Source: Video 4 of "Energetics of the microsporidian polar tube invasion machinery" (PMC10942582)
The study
Microsporidia are single-celled intracellular parasites. Their spores hold a long, thin, coiled polar tube, which is fired out on germination and carries the infectious cargo into a host cell. The authors combine 3D electron microscopy, high-speed light microscopy and fluid-dynamics calculations to compare possible mechanisms of tube firing.

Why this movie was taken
It belongs to experiments in which purified Anncaliia algerae spores germinate in buffers of different viscosity, set by 0 to 4% methylcellulose (MC). This is the 0% MC condition, with no thickener added. Dried spores on a coverslip were given germination buffer (10 mM glycine-NaOH pH 9.0, 100 mM KCl) and imaged immediately at 37 °C on an inverted microscope with a 63x DIC objective. It is a single panel of transmitted light, with no fluorescent marker described. The printed clock runs from 0.01 to 1.98 s over 60 frames, about 0.03 s apart. Scale bar 5 µm.

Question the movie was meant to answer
In buffer without added thickener, does any spore in the field germinate, and if so, how do the polar tube's length and the spore's appearance change over time?

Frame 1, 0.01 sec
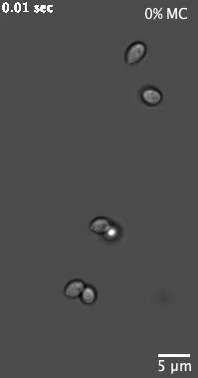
These are dormant spores of *Anncaliia algerae*, each a pressure-resistant capsule built to deliver its contents into a host cell. A chitin-containing wall encloses the infectious sporoplasm, a posterior vacuole and a polar tube, which is anchored at the apical pole and coiled around the interior. In microsporidia generally, a germination cue is thought to raise internal pressure through water uptake. The wall then gives way at the apex and the tube fires out, probably by turning inside out, to many times the spore's length within seconds or less. The sporoplasm and nuclei must squeeze through this narrow conduit. Here alkaline, potassium-containing buffer supplies the cue. Because the tube must push against the surrounding fluid, changing viscosity tests how much external drag limits firing; buffer without methylcellulose is the low-drag baseline.

At 0.01 s, none of the six or so spores has visibly germinated. The clearly focused ones are smooth ovals about 3–4 µm long, their bodies contrasting with the buffer as expected for densely packed, intact contents, and no filament leaves any of them. The intensely bright member of the middle pair is probably a tilted or out-of-focus spore, so its state is uncertain. Early internal priming would not be visible here.

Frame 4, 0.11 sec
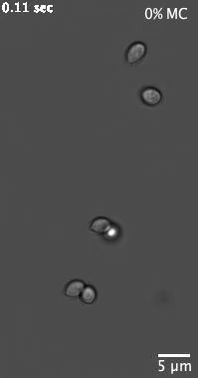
The spores stay closed through the first tenth of a second: none has extruded a polar tube, and each keeps its oval outline, position and dense, refractile contents. The interiors look slightly dimmer in several spores at once, including both members of the lowest pair. Such a shared, slight change fits a small focus shift better than cytoplasm leaving any one spore, which should be abrupt and accompanied by a filament.

The quiet interval tells us that no apex has visibly given way yet, but not that the spores are inactive. Water uptake and pressure build-up, if under way, could proceed inside a stiff wall with little change in shape, so a spore close to firing may look just like one that will never respond. Firing is known to be very fast once it starts, so the wait before it probably reflects triggering inside the spore rather than drag from the surrounding buffer, which acts on the tube only once it emerges.

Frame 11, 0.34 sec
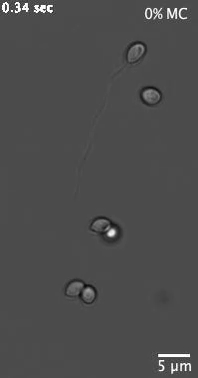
The uppermost spore germinates, firing its polar tube from the end facing the lower-left side, which must be the apical pole. A short stub is clear by 0.21 s, with a faint hint at 0.18 s. Visible length then rises from about 3 µm to 5–6 µm by 0.24 s, hardly changes by 0.28 s, and leaps to 13–14 µm by 0.31 s and 23 µm by 0.34 s, several spore lengths. Extension therefore runs near 80 µm/s, seems to hesitate for one 0.03 s step, then exceeds 200 µm/s. The hesitation may be real, but the leading end looks blurred just then, so a tip that left focus could hide new length and exaggerate the leap after it.

The bends near the spore largely hold their places as new length appears beyond them. This fits eversion, with the tube turning inside out at its advancing tip, but does not prove it. The wall keeps its oval outline while the interior gains a sharper lengthwise feature, probably coils and membranes rearranging as the tube unspools. Cargo cannot be seen in the tube yet.

The neighbours stay closed in the same buffer, so triggering differs from spore to spore.

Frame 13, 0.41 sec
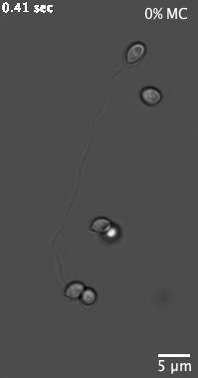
The polar tube keeps lengthening until its tip reaches the lowest spore pair, where it appears to push on them. Visible length rises from about 23 to 35 µm by 0.38 s, roughly 350 µm/s and the fastest step so far. It then gains only about 2 µm by 0.41 s, as the visible end meets the left spore's edge. Extension may have stalled against this obstacle or continued out of sight above or below it, so the slowdown need not mean the spore's driving pressure is spent.

Both touching spores shift about 0.3 µm away from the oncoming tube, and the right one looks rounder, as if tilted, while the others stay put. That argues for local force from the tube, directly or through fluid, rather than stage drift. Neither has visibly germinated.

Older bends still largely keep their places, again consistent with growth at the tip. The firing spore keeps its oval wall while its internal pattern shifts, probably reflecting continued uncoiling; no cargo is identifiable.

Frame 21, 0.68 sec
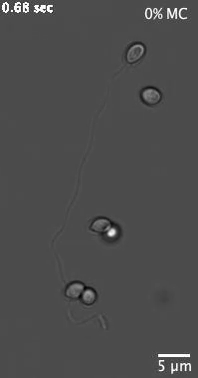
The polar tube passes above or below the left spore of the lowest pair and emerges beyond it, then its extension slows sharply. The apparent stall at 0.41 s was therefore at least partly tube hidden by that spore. Including about 4 µm hidden, its length rises from roughly 37 to 43 µm by 0.44 s and 51 µm by 0.54 s, the rate falling from about 180 to 70–100 µm/s. It then changes little. Germination of the left spore could also produce this filament, but its timing, its alignment with the incoming tube and that spore's unchanged body favour one continuous tube.

The slowdown fits a tube nearing full deployment, though friction against the spore or falling pressure could contribute. The older shaft keeps its bends, while the newest few micrometres fold and reorient and look thicker at times. Cargo flow could contribute to this, but so could tilt, defocus or tube doubling back on itself; no discrete cargo is identifiable.

The firing spore keeps its oval wall around a more clearly outlined interior, consistent with unspooling, but emptying is not established.

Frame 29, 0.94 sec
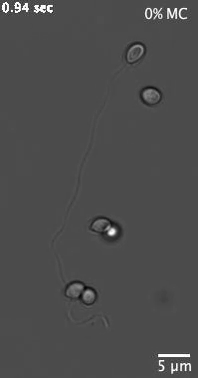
The polar tube's rapid extension is over and it now serves as a deployed conduit, its continuous length holding at about 51 µm through this quarter-second. Its far end swings by less than about 0.5 µm and relaxes from a sharp fold into a smoother curve, as expected for a flexible free end in thin buffer, while the older bends toward the spore stay where they were laid down. The plateau fits a tube at or near full deployment, although resistance where it passes the lower spore pair cannot be ruled out.

One sign of activity remains: from about 0.84 s a small dark spot appears within 1 µm of the distal shaft and darkens by 0.94 s. It could be a stretch of tube seen end-on, so more tube may lie above or below focus than the visible line shows.

The stop does not mean infection cargo has been delivered. In other *A. algerae* work, elongation is followed by a static phase in which sporoplasm is still passing through, before it emerges at the tip (PMC10381864); no droplet is visible here. The fired spore keeps its oval wall and sharply outlined interior, so any continuing flow is too subtle to resolve. The other spores remain ungerminated.

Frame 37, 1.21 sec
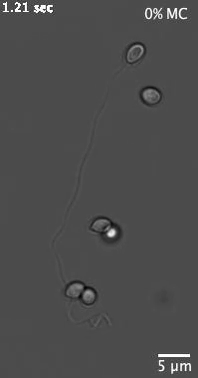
The polar tube's far end gains folds one after another while the rest of the tube stays put. From about 0.98 s the simple bend beyond the lowest spore pair gains a second leg, which fills in toward the dark spot seen earlier. By 1.21 s a third, shorter leg turns from that spot back toward the shaft, so the end has become a zigzag. Its outermost visible point moves only about 0.5 µm, yet the two new legs add roughly 4 µm of traceable tube.

That weakens my reading that extension had stopped: the tube may still be advancing at about 10–20 µm/s, far below its peak, with new length folding up because the tip meets resistance, perhaps at the coverslip. The orderly sequence of new legs fits this. Alternatively, length already deployed above or below focus has swung into view. Late cargo flow or falling pressure could also bend a flexible tip, but neither is visible.

No droplet of sporoplasm has emerged. The fired spore keeps its wall and internal outline, so this frame gives no sign of further emptying, and its neighbours remain ungerminated.

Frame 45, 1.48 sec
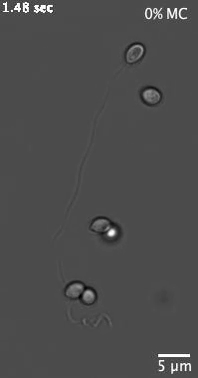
The polar tube adds one more small piece at the end of its zigzag. The two outer folds hold their shape and place, but at about 1.38 s a bright, thick-looking hook about 1 µm long appears where the innermost fold comes back beside the shaft. It continues the sequence of folds seen earlier, so slow advance of the tip remains possible, now at only a few micrometres per second. The bright spot could also be cargo reaching the tip, or tube tilting along the viewing axis; no sporoplasm droplet appears. In other work the tip of an extruded *A. algerae* tube forms a J-shaped hook (PMC10468886), so this may be the true tip.

From the same moment every unfired spore begins to brighten together, which points to a small drift of focus rather than a cell response. The hook may partly owe its appearance to that. At 1.48 s, about 3 µm of tube disappears at the bend before the lowest spore pair. Both flanking segments keep their positions, so this faint stretch has probably lost contrast or left focus rather than broken; a severed tube would be expected to spring apart or drift. The fired spore's wall and internal outline persist, and its neighbours remain ungerminated.

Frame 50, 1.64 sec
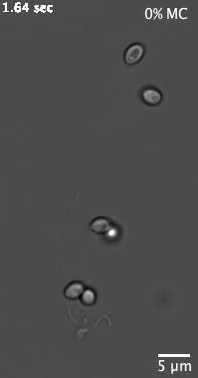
The polar tube's contents probably begin to emerge, from the hook at the end of its last fold rather than from the outermost bend. Between 1.54 and 1.58 s, a short straight segment ending in a bright knob extends about 1.5 µm beyond the hook, a step of at least 40–50 µm/s. By 1.64 s the knob has become a curled or lumpy shape 1.5–2 µm across. It could be the first sporoplasm emerging, the true tip flicking into focus or a fold springing open; it is too irregular to call a droplet. If it is cargo, the hook marks the tube's open tip, and the earlier folds were laid down on the way to it.

The shaft meanwhile fades. After the earlier gap before the lowest spore pair, the stretch next to the fired spore is lost by 1.51 s, the upper third by 1.61 s and the middle by 1.64 s, while the brighter end beyond the pair is still visible. Dense contents leaving the tube would lower its refractive contrast and could produce this roughly spore-to-tip order. But all the unfired spores keep brightening over the same interval, so focus is drifting, and the faintest stretches of a thin line would drop out first anyway. This movie cannot separate the two. The fired spore's wall persists, and no other spore germinates.

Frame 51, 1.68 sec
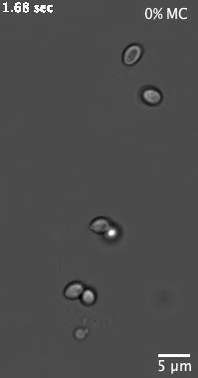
The fired spore now appears to deliver its infectious cargo: the lumpy shape just beyond the polar tube's hook rounds up into a smooth droplet about 2 µm across within one 0.03 s step, with a small projection toward the folded tube. This is the appearance expected of sporoplasm, whose membrane would pull it into a sphere once free of the narrow tube. It makes first emergence the best reading of the knob seen from 1.58 s, roughly 1.4 s after firing began.

The spore changes in the same step. Its interior becomes a more uniform dark centre inside a pale rim, losing the bright patch near the apical end, and the body shifts about 0.3 µm toward the tube while its neighbours stay put. Loss of the remaining contents could explain the interior. Recoil from ejection should push the spore the other way, so the shift is more likely a pull from the tube or a loosened hold on the glass. In other work on microsporidia the tube shortens after cargo emerges (PMC10931468), but shortening is not visible here.

The tube beyond the lowest spore pair, including its zigzag, loses most of its contrast in this one step. The unfired spores change only slightly in the same step, so slow focus drift alone explains this poorly and emptying becomes more likely. No other spore has germinated.

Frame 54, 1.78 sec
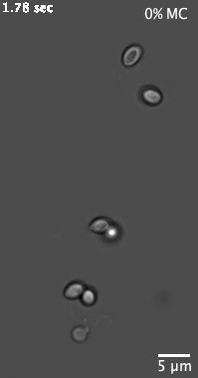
The sporoplasm droplet keeps enlarging at the polar tube's tip, from about 2.2 to 2.6 µm across at its dark edge, with most of the gain by 1.74 s. If it is roughly spherical, its volume rises about 1.6- to 2-fold in 0.1 s, strengthening the reading of delivered cargo over a tube segment swinging into focus. Material still arriving through the tube could drive this, but water entering the newly exposed sporoplasm, flattening against the coverslip or defocus could also widen it. Its more even, lower contrast allows any of these.

The fired spore keeps its dark centre and pale rim, without an obvious second emptying step, so the optical change at 1.68 s does not establish when outflow ends. The last visible stretch of tube above the lowest spore pair vanishes by 1.71 s, while faint distal curves persist. That fits an emptied tube still in place, although focus is still drifting, as the unfired spores continue to brighten together. The droplet retains its small projection, perhaps its attachment to the tube: in other work the sporoplasm of *A. algerae* stays attached at the tube's hooked tip (PMC10468886). No other spore germinates.

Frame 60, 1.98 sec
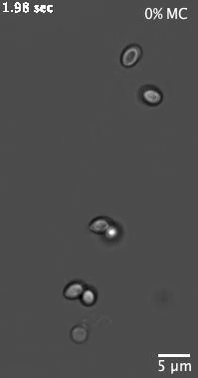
The sporoplasm settles into a nearly smooth sphere about 2.8 µm across, its earlier rapid swelling reduced to a gain of perhaps 0.2 µm over 0.2 s. Its projection shrinks to a faint trace, as expected if membrane tension rounds the cargo up once inflow is ending, though detachment from the tube is not shown. The folded distal tube remains faintly visible and largely still.

The emptied-looking spore keeps its wall but drifts about 0.2 µm further toward its apical end, while its neighbour stays put. Its pale inner outline draws away from the posterior wall, leaving a grey crescent there. Collapse or shift of leftover membranes, perhaps including the posterior vacuole, could cause this; slow tilting of a loosened shell could too. In an electron-microscopy reconstruction of a germinated *A. algerae* spore from the same study, the posterior vacuole stays behind and the wall buckles inward, but no dent can be made out here.

So one spore of about six visibly germinated within 2 s: about 51 µm of tube deployed in under 0.4 s, with a few micrometres of folds appearing afterwards, while probable cargo appeared only about 1.4 s after firing began. Rapid tube extension and visible cargo release were thus clearly separated in time.

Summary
A dormant *Anncaliia algerae* spore stores a coiled polar tube that, once triggered, becomes the conduit for its infectious sporoplasm. In microsporidia generally, internal pressure is thought to drive firing, and the tube probably turns inside out as it extends; pressure cannot be seen here. One of about six spores germinated. Its tube appeared at about 0.2 s, peaked near 350 µm/s between 0.34 and 0.38 s, and nudged and passed the lowest spore pair. It reached about 51 µm by 0.54 s, while older bends largely kept their places, consistent with growth at the tip. Rapid extension then ended, but from about 0.98 s new folds appeared one after another at the far end, adding roughly 4 µm by 1.21 s and a small hook at 1.38 s. A knob emerged from the hook by 1.58 s, rounded into a probable sporoplasm droplet at 1.68 s and reached about 2.8 µm across by 1.98 s. From 1.48 s the tube lost contrast, while focus was also drifting. The fired spore kept its wall but ended with a darker centre inside a pale rim, having moved nearly 0.8 µm toward the tube.

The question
Yes: without thickener, the uppermost spore germinates. The movie answers this clearly. Tube length is answered well up to about 0.54 s: about 3 µm at 0.21 s, 23 µm at 0.34 s, 37 µm at 0.41 s and 51 µm at 0.54 s, including about 4 µm hidden behind a spore. Later length is less certain because the far end folds and the shaft fades. The spore's appearance is answered partly: its oval wall persists while its interior becomes sharply outlined (0.41–1.21 s), then pale-rimmed with a darker centre (1.68–1.98 s). That suggests emptying but does not measure it. A single firing event cannot show how viscosity matters.

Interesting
1. The probable sporoplasm appeared about 1 s after rapid extension ended. Cargo transit or exit, rather than tube extension, may limit delivery. The delay is clear; its cause is not. It fits earlier work describing elongation, a static phase, then cargo release, taking about 1.6 s in *A. algerae*; a tip that opens late is one proposed reason for a pause in nuclear transit (PMC10381864). Here folds were still appearing at the tip during the wait, so slow extension may have continued. Labelled nuclei or cytoplasm, imaged at high speed in many spores, would show when cargo enters and crosses the tube.

2. The tube faded roughly from spore toward tip around the time the droplet formed, perhaps as dense contents moved out. Confidence is moderate to low: every unfired spore brightens from 1.38 s, before the fading, so focus was drifting and faint stretches would vanish first. Two things still favour emptying: the brightest distal stretch faded in the single step in which the droplet rounded up, and in the study's 4% methylcellulose recording the tube also fades as cargo emerges while the unfired spores barely change. Fast volumetric or quantitative phase imaging would separate the two.

3. The droplet's estimated volume rose about 1.6- to 2-fold within 0.1 s. If spherical, it ends at roughly 11 fL, close to the 12–13 fL enclosed by the spore's own outline measured in the same way, so nothing beyond the spore's contents is required. Continued inflow could explain the growth; water entry, flattening or defocus could contribute, so confidence is low. Varying osmolarity and measuring droplet volume in three dimensions would test it.

